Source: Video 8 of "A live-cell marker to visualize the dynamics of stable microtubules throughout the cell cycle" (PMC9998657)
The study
The authors introduce StableMARK, a rigor (ATPase-impaired, G234A) mutant of human Kinesin-1 fused to two mNeonGreen proteins, intended to mark stable, long-lived microtubules in living cells. They use it in cultured cells to study how these microtubules behave.

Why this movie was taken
It belongs to the experiments on the ends of StableMARK-labelled microtubules. A live human U2OS cell expresses StableMARK and EB3-tdTomato, a protein that binds the growing ends of microtubules; no drug treatment is mentioned. The two colours are overlaid in one panel. The text does not say which colour is which; magenta is probably StableMARK and cyan probably EB3, but this is unsure. The view is a small, enlarged region filmed by TIRF microscopy, which shows only the part of the cell near the coverslip, at 2 frames per second for 8.5 s (printed clock in seconds; playback 5× sped up). No scale bar is visible; the camera pixel was 0.065 µm before enlargement.

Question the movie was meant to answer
Is there microtubule growth, as reported by EB3, at the ends of StableMARK-labelled microtubules or not?

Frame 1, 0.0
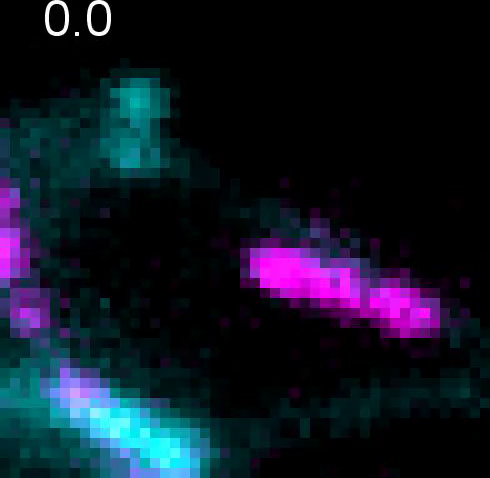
Microtubules in this U2OS cell are tubulin polymers that grow and shrink mainly at their plus ends. Most turn over within minutes, while a stable subset persists much longer. StableMARK, a kinesin-1 locked in its tightly bound state, marks that subset. EB3 recognises the freshly added, GTP-like lattice behind a growing plus end, so it forms a comet that decays as the lattice matures, and a pausing or shrinking end loses it. The experiment asks whether the ends of StableMARK-labelled microtubules carry such comets.

I provisionally read the two signals according to the probable assignment, which one frame cannot confirm. StableMARK then occupies an isolated stretch about 1.4 µm long, with only faint EB3 signal alongside and no bright comet at either end, as expected if those ends are not growing. A second StableMARK track curves along the cell region to its left and leads into a strong EB3 streak about 1 µm long, with the two signals overlapping at the near end. That could be growth from a stable microtubule, or a dynamic one running beside it. The weaker EB3 patch and haze are probably a dimmer comet and unbound protein. Both bright segments are comet-sized, so movement must test the assignment and reveal growth.

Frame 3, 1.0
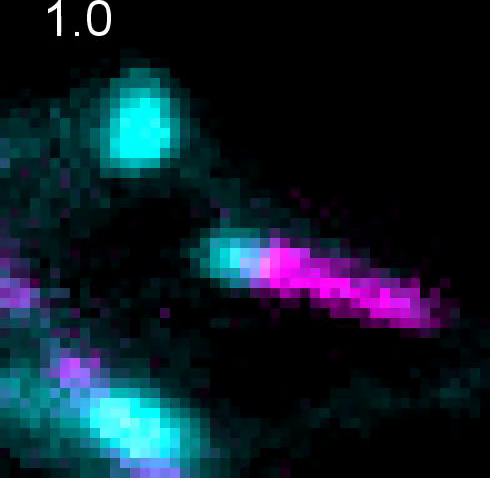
A growing plus end is probably emerging from one end of the isolated StableMARK segment. EB3 was not visibly enriched there at the start, appeared faintly within half a second, and now forms a compact spot joined to that end and overlapping its tip. Its front reaches about 0.3 µm beyond the segment's starting position, fast but plausible for microtubule growth, although brightening exaggerates the advance. The StableMARK segment barely moves and its other end has no clear comet, which supports the marker assignment and suggests that only one end is growing. A neighbouring dynamic microtubule emerging from behind the stable one could look the same.

The separate EB3 patch brightens strongly almost in place, without StableMARK, so another growing end is probably entering the TIRF layer rather than gliding across it. The lower EB3 streak becomes more compact and its brightest part shifts back toward the StableMARK track, weakening my idea that it was growing outward from that track.

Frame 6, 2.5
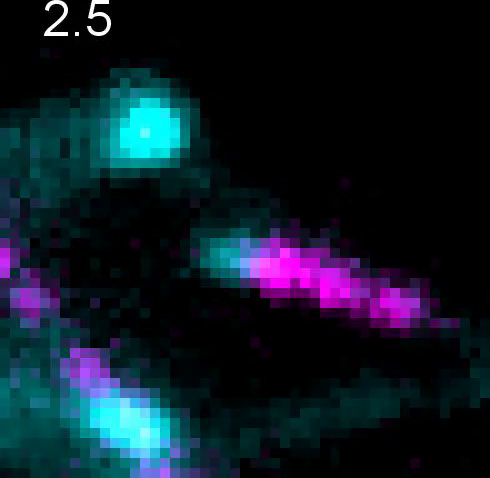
The growing end I inferred on the isolated StableMARK segment is probably slowing or pausing. Its EB3 fades steadily over 1.5 s but stays attached at the same place, with no clear advance of its front. At a typical 0.2-0.3 µm/s, sustained growth would have carried it about 0.3-0.45 µm farther. EB3 is lost when new GTP-tubulin arrives more slowly than the lattice matures, so a fading, stationary signal fits a stalling end. A tip tilting out of the TIRF layer would also dim. The StableMARK stretch does not shorten, so there is no sign of shrinkage into the stable lattice. My earlier reading of rapid outgrowth was probably too strong, since much of it may have been EB3 brightening in place.

The other two EB3 patches stay bright without travelling, unlike comets gliding along the coverslip. The lower one has StableMARK on both sides, so it may be a neighbouring microtubule's end or EB3 held along the lattice.

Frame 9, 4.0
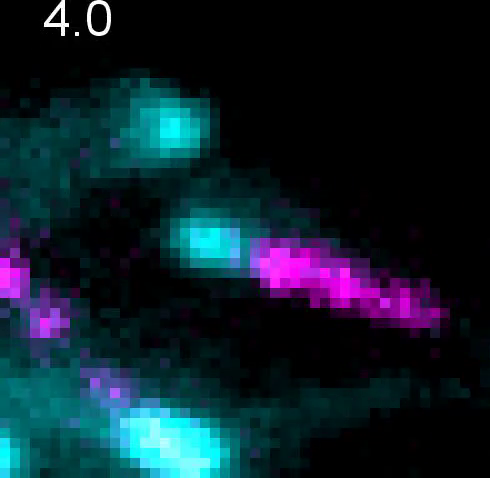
The EB3-bearing end of the isolated microtubule appears to have resumed growing, so the fading I read as a stall was probably a brief slowdown or focus-related dimming. From clock 3.0 to 4.0 its EB3 brightens and moves outward about 0.15 µm, away from a StableMARK segment that stays almost in place and shifts slightly the other way, if at all. New lattice thus seems to extend from the stable one without gaining visible StableMARK, perhaps because the rigor motor has not yet bound it or disfavours it. The opposite end still lacks a comet.

The lower EB3 streak now travels about 0.25-0.3 µm along its track, but the StableMARK patches behind it shift about 0.15-0.2 µm the same way. A rigor kinesin should not walk, so that microtubule is probably sliding or bending, with perhaps some growth added. The separate EB3 patch creeps toward the cell edge and dims, consistent with slow growth or a tip leaving the TIRF layer.

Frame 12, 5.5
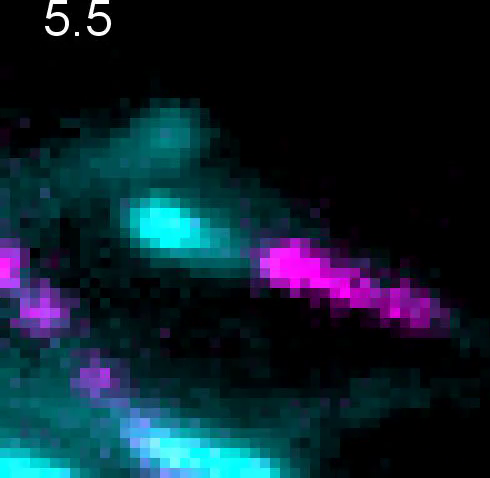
The isolated microtubule is now clearly growing from one end. Its EB3 moves about 0.3 µm away from an almost stationary StableMARK segment, or roughly 0.2 µm/s, and takes on a comet form with a bright front and a dimmer tail leading back. The intervening lattice gains little visible StableMARK, so freshly added lattice probably remains unmarked at first. The opposite end still has no comet. A dynamic neighbour emerging from behind the segment remains possible.

The lower EB3 streak lengthens and its front advances about 0.4 µm, while the StableMARK patches behind it shift slightly backward, so plus-end growth now explains it better than the sliding I favoured. The growing end is probably not that of the labelled microtubule, however. EB3 heads off at a shallower angle, and its front now lies about 0.4 µm to one side of the line along which StableMARK continues, so a dynamic microtubule crossing or branching away from the track is more likely. Another EB3 signal near it, without clear StableMARK, extends at a similar rate.

The separate EB3 patch fades almost in place, leaving a faint strand behind it. Its microtubule has probably paused or begun to shrink, although a tip lifting out of the TIRF layer would also dim.

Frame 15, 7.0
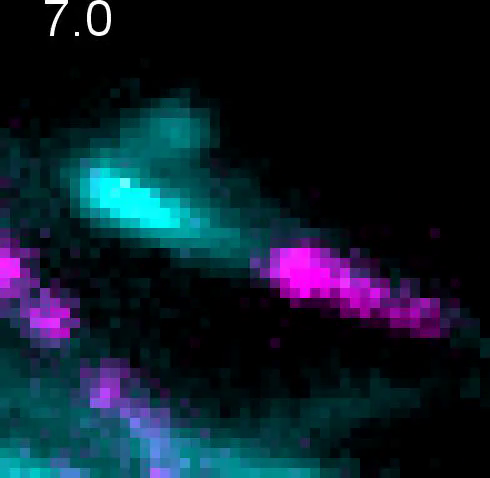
The isolated microtubule keeps growing from the same end. Its EB3 front advances about 0.4 µm in 1.5 s, roughly 0.25 µm/s, and the bright zone lengthens, as expected when GTP-like lattice is added faster than it matures. A dim EB3 tail still leads back to the StableMARK segment, which slips slightly backward, by less than 0.1 µm. The new stretch remains without clear StableMARK, and the opposite end has no comet. This continued alignment favours growth from the stable lattice, though a hidden neighbour is still possible.

The lower EB3 streak fades as its leading part extends along and probably out of the field. The StableMARK track keeps its course and is now plainly visible where the streak had covered it, which further supports two separate microtubules: a stable one, and a dynamic one growing away across it. Growth of the labelled microtubule there is not shown.

The separate EB3 patch stays dim but neither disappears nor retracts, favouring a pause or slow growth over the shrinkage I suggested.

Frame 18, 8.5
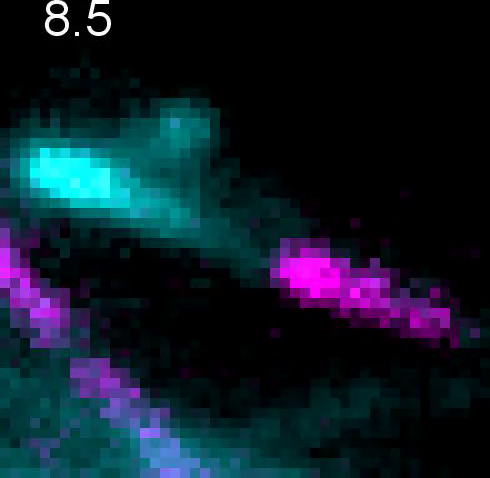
The isolated microtubule is still elongating from its one active end, and its EB3 comet now travels as a unit. Its front advances about 0.4 µm in 1.5 s, near 0.28 µm/s, and the rear of the bright zone follows by a similar distance, so the zone keeps roughly the same length. That fits new GTP-tubulin being added about as fast as older lattice matures and releases EB3. The front now lies roughly 1.8 µm beyond the StableMARK segment. A dim EB3 tail bridges them without clear StableMARK, and the far end still has no comet.

The stable segment itself is creeping backward, by nearly 0.1 µm here and almost 0.2 µm since 4.5 s. Both of its edges and the pattern between them shift together, while the neighbouring StableMARK track stays put, so the microtubule is probably sliding rather than losing marker. Lattice is therefore being added slightly faster than the comet's advance suggests, at about 0.3 µm/s.

The travelling signal beside a nearly stationary one strongly supports the marker assignment. It suggests that a stable microtubule can carry a dynamic end, although a hidden neighbour remains possible.

The separate EB3 patch persists in place, consistent with a pause. The bright lower streak has gone, leaving diffuse EB3 along the StableMARK track and no clear comet, so growth there remains unproven.

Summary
Microtubules grow by adding GTP-tubulin at an end. EB3 marks that fresh lattice and leaves as it matures, while StableMARK is meant to label long-lived lattice. I took the stationary signal to be StableMARK and the travelling, comet-like one to be EB3. Their behaviour supports that reading but does not prove it.

At 0.0 s, an isolated StableMARK stretch about 1.3-1.4 µm long had no bright EB3 at either end. By 1.0 s, EB3 had gathered at one end, then dimmed without clear advance until 2.5 s, probably a slowdown or a focus change. Advance resumed between 3.0 and 4.0 s and reached roughly 0.25 µm/s between 5.5 and 8.5 s, within the usual range for EB3-marked ends in cultured cells (PMC8606533). The EB3 front finished about 1.8 µm beyond the segment, with dim EB3 between them and no clear StableMARK. The other end never gained a clear comet.

A separate EB3 patch brightened by 1.0 s, crept slightly and then dimmed, so its microtubule probably slowed or paused. The lower EB3 streak advanced at a shallow angle away from the StableMARK track and was gone by 8.5 s, so it probably belonged to a separate dynamic microtubule.

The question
Probably yes, at one end. EB3 appears against one tip of the isolated StableMARK segment (1.0 and 2.5 s), separates from it (4.0 s) and travels away along nearly the same line (5.5, 7.0 and 8.5 s) while the segment moves little and in the opposite direction. That indicates growth of new lattice from a stable stretch.

The answer is partial. Without a tubulin label, the movie cannot exclude a dynamic neighbour emerging from behind the segment, nor show that the edges of the label are the microtubule's true ends. In a companion movie with labelled tubulin, one StableMARK stretch stops while the microtubule visibly continues beyond it. The second, quiet edge could be a minus end, a pausing end or unlabelled lattice leaving the TIRF layer. The lower streak shows the risk: it overlapped a StableMARK track, yet its growth left that line. This is one example, so it cannot show how common such growth is.

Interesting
1. New lattice stays without clear StableMARK for several seconds, leaving a sharp boundary. Binding may be slow, free motor scarce, or the older lattice favoured by its conformation or modifications. StableMARK-labelled microtubules in U2OS cells mostly have an expanded lattice (PMC11471893), which makes conformation a reasonable candidate. I am fairly confident of the boundary, but not its cause. Longer imaging with labelled tubulin would show whether the marker fills in; staining the same cell for acetylated or detyrosinated tubulin would test for a modification boundary.

2. Growth begins hesitantly, then quickens once EB3 is clear of the segment. Stable lattice may hold its end paused until a cap builds, or the tip may simply have tilted in the TIRF layer. Confidence is low. Many such events with tubulin and depth-resolved imaging would help, as would comparing cells with little or no StableMARK.

3. The whole segment slips about 0.15–0.2 µm away from the growing end after 4.5 s. Both edges and the label pattern move together while the neighbouring StableMARK track does not, so sliding fits better than motor leaving one edge or stage drift. Growth pushing on an obstacle could drive it, as could motors or flow in the cytoplasm. I am moderately confident of the sliding, which is under three camera pixels, and not of its cause. Tubulin speckles on many such microtubules would show whether sliding starts and stops with growth.

